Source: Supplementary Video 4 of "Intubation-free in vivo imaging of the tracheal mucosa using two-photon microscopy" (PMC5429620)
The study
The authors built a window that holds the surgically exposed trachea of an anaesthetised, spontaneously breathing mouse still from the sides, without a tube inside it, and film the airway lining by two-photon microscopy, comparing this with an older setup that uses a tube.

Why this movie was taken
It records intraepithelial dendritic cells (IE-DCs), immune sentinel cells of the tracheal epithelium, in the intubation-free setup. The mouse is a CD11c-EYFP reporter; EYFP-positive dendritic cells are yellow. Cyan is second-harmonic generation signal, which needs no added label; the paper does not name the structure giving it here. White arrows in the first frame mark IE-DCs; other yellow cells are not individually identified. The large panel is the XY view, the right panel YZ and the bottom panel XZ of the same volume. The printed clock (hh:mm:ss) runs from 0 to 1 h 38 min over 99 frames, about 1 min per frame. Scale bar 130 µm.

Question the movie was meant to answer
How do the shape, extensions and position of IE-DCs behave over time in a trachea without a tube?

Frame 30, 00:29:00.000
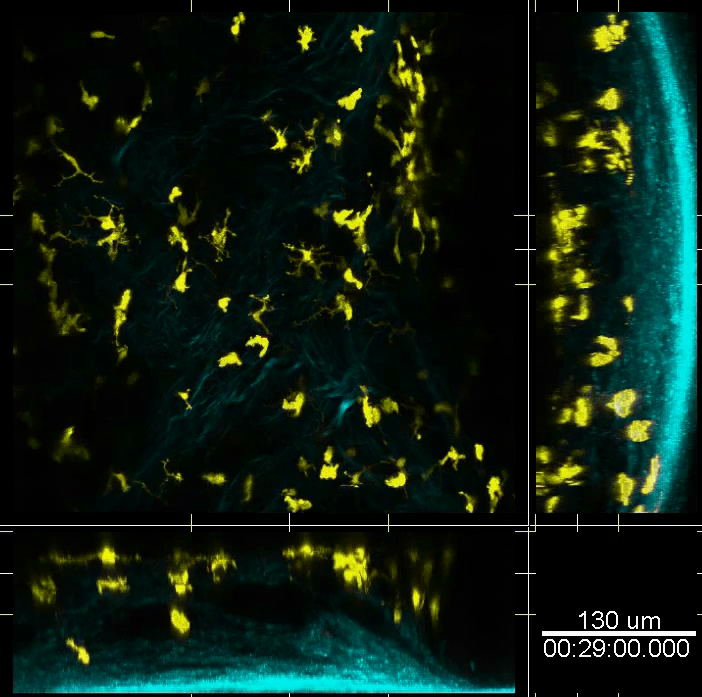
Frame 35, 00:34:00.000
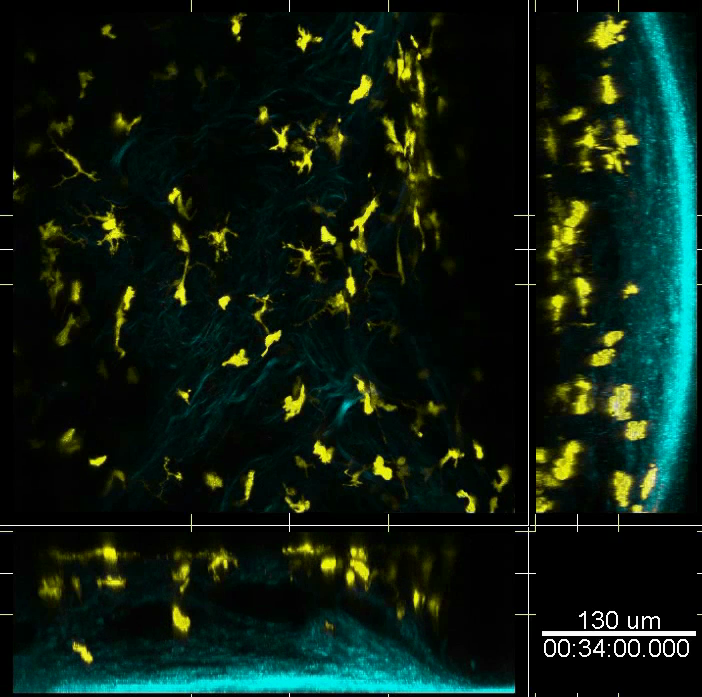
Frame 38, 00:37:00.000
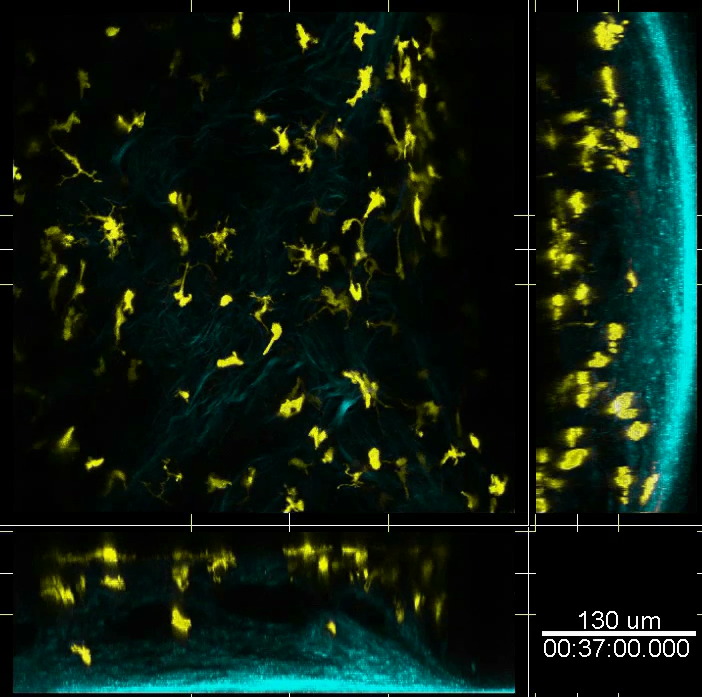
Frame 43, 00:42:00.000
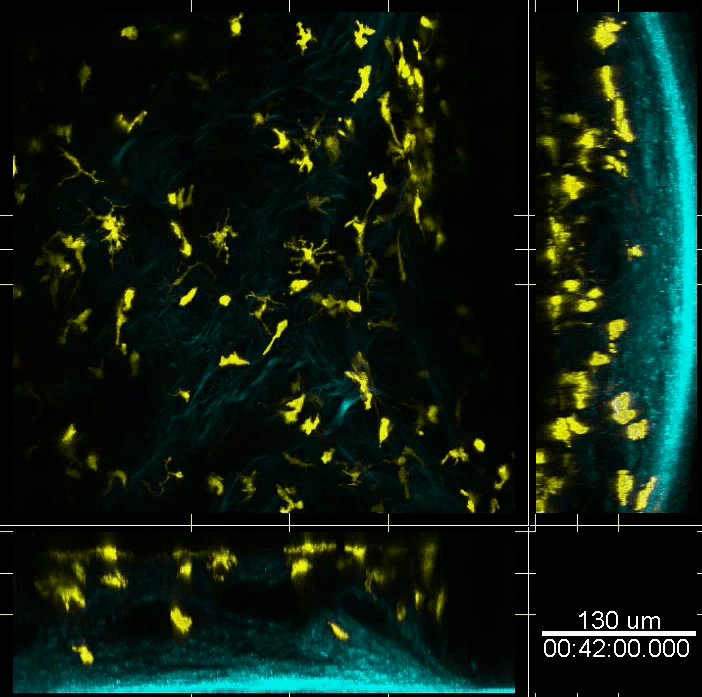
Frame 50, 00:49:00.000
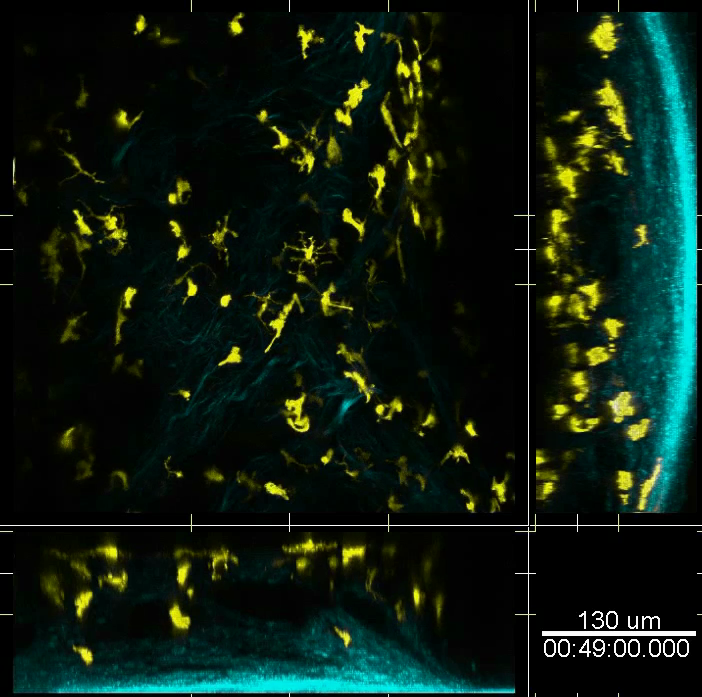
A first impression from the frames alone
A deep EYFP cell makes one long, directed run along the wall layer, then parks for about 40 minutes. Seen: in YZ a single small body is visible by frame 29. It advances in one direction along the inner edge of the SHG-rich layer until about frame 57, then stays near that site to the end. Read off the contact sheets, the run is roughly 80-90 µm in 28 min, about 3 µm/min. The notes recorded only its last 25 µm. XZ agrees independently: a body appears on the SHG mound near frame 34, is present through frame 54 and is gone by frame 57, as expected if it crossed the strip of tissue shown in XZ. Inference: the plan view probably covers only the upper tissue, so this traffic is nearly invisible there. The straight run along an interface, followed by arrest, differs from the stop-and-go crawling of the shallower compact cells. It may be guided by perichondrium, a vessel or a matrix plane, with a local stop signal.

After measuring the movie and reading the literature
One immune cell runs straight, then parks
In the wall of one living mouse windpipe, one fluorescent CD11c-reporter cell left the tissue just under the lining, moved outwards, travelled about 100 micrometres nearly straight along a collagen-rich layer in half an hour, then stayed put for the remaining 41 minutes while still changing shape.

What could not be tested comes first: cell type, guidance by a structure and a stop signal all need labels this movie lacks. The run followed by a park was seen in one cell in one movie.

That event is real. In YZ one small EYFP body is followed without a gap from frame 20 to 99. In frames 26-57 it covers 100 um net on a 110 um path at 3.2 um/min, with a slower middle stretch. It then stays within a few micrometres until the film ends, 41 min later, still changing shape. XZ shows the body only in frames 35-56, close to when it should cross that slab. SHG next to the path moved 2 um. In the stretch where three axes can be measured, straightness is 0.81 rather than the 0.91 of the projection.

Two details change the reader's story. The cell does not start deep: plan view shows it until about frame 26, shrinking as it sinks out of the luminal slab. It leaves the subepithelial layer and turns along the inner face of the SHG zone, which is the outer side of the wall (inferred from Fig 3). And x during the park could be sampled only twice, at frames 76 and 88, when it equalled the exit x.

Travel along an interface is seen; guidance is not. A very dim reddish streak lies near the stop, but about 85% of the run has no streak, and the XZ spot is about 9 um from the cell, so it is weak evidence. The contrast with shallow cells is overstated: one moved about 53 um in 10 min. The run is the most persistent automatic track, yet shallow tracks break when cells merge.

Among other deep cells, one moved outward into the SHG zone over frames 69-81, and two others at similar depth stayed put throughout. In Video 8, the only other testable movie, 1 of 17 YZ tracks makes a 106 um run at straightness 0.90 and 4.6 um/min, but towards the lumen and without a visible long park. Runs recur; a shared outward route does not.

The source paper discusses only IE-DC probing for this movie. The nearest work, PMC2583051, found dermal DC crawling at 3.7 um/min at rest; tracheal explants gave <1 um/min. What is left as new is the place and one run-then-park sequence. The best reading is ordinary crawling by a subepithelial CD11c+ cell.

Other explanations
1. Guidance along a discrete fibre, vessel or nerve: 0.1. A static dim reddish streak lies at y about 185-220 px in YZ, near the stop. Against: the run spans y 321-203, so about 85% of it has no visible streak; the faint static XZ spot is at x 326-328, about 9 um from the cell's exit x of 338; raw red is only 10-46 of 255, and the brightest part is next to another EYFP cell and may be spill. Needs labels; cannot be run.
2. Chemokine-directed movement to a lymphatic and arrest there: 0.15. No lymphatic label; cannot be tested.
3. EYFP+ macrophage or monocyte rather than DC: 0.25. One reporter cannot separate them; whole-body travel is unlike the probing airway macrophages of PMC9560158.
4. Response to surgery or imaging rather than steady state: 0.2. Cannot be tested.
5. Several cells in succession: <0.03, rejected by the track.
6. Tissue drift: <0.01, rejected.
7. Park hides motion in x: 0.05; x unchanged at the two sampled frames, z SD 0.8 um.
Rivals 1-4 are not exclusive of crawling.

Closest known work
Nearest, PMC2583051 (opened): dermal DC in CD11c-YFP mice crawl at rest at 3.7 +/- 0.3 um/min, polarised, with close contact to matrix; they slow or arrest after danger signals. Same reporter type and speed; different tissue. Left as new: only the place (outer tracheal wall in vivo) and one run-then-park sequence.
PMC4366375 (opened): CD11c-YFP DC in mouse trachea explants 'migrated minimally', <1 um/min. Same organ, opposite average; a mean can hide rare runners.
PMC9560158 (opened): in lung slices CD11c-YFP DC move whole bodies, airway macrophages probe in place, in collagen-rich regions. Same motility; not trachea, not in vivo.
PMC3458805 (opened): airway DC velocities in lung slices, limited to cells matching the airway SHG; no directed run in the passages read.
PMC6440485 (abstract only): DC arrest in inflamed ear lymphatic capillaries.
PMC11837973 (abstract only): DC exodus through lung lymphatics after inflammation.

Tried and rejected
- Several cells in succession: rejected, 80/80 frames linked.
- Tissue shift: 2 um in y, 0.1 px in z. Whole-panel correlation against frame 11 or later gave 4-9 px shifts in z relative to the first frame; that first frame is dimmer in SHG, and the local measure, from frame 20 on, shows no z shift during the run.
- 'Differs from shallow cells': the run ranked first of 35 YZ tracks, and above all 68 plan-view tracks in net speed (their best 2.56 um/min, straightness 0.60). But those tracks break when cells merge, and a shallow cell followed by hand did about 53 um in 10 min. Not a fair test; greater speed is rejected, greater persistence is unproven.
- Streak as guide: overlaps only the end of the run, XZ offset about 9 um; not kept.
- First appearance at frame 29: wrong.

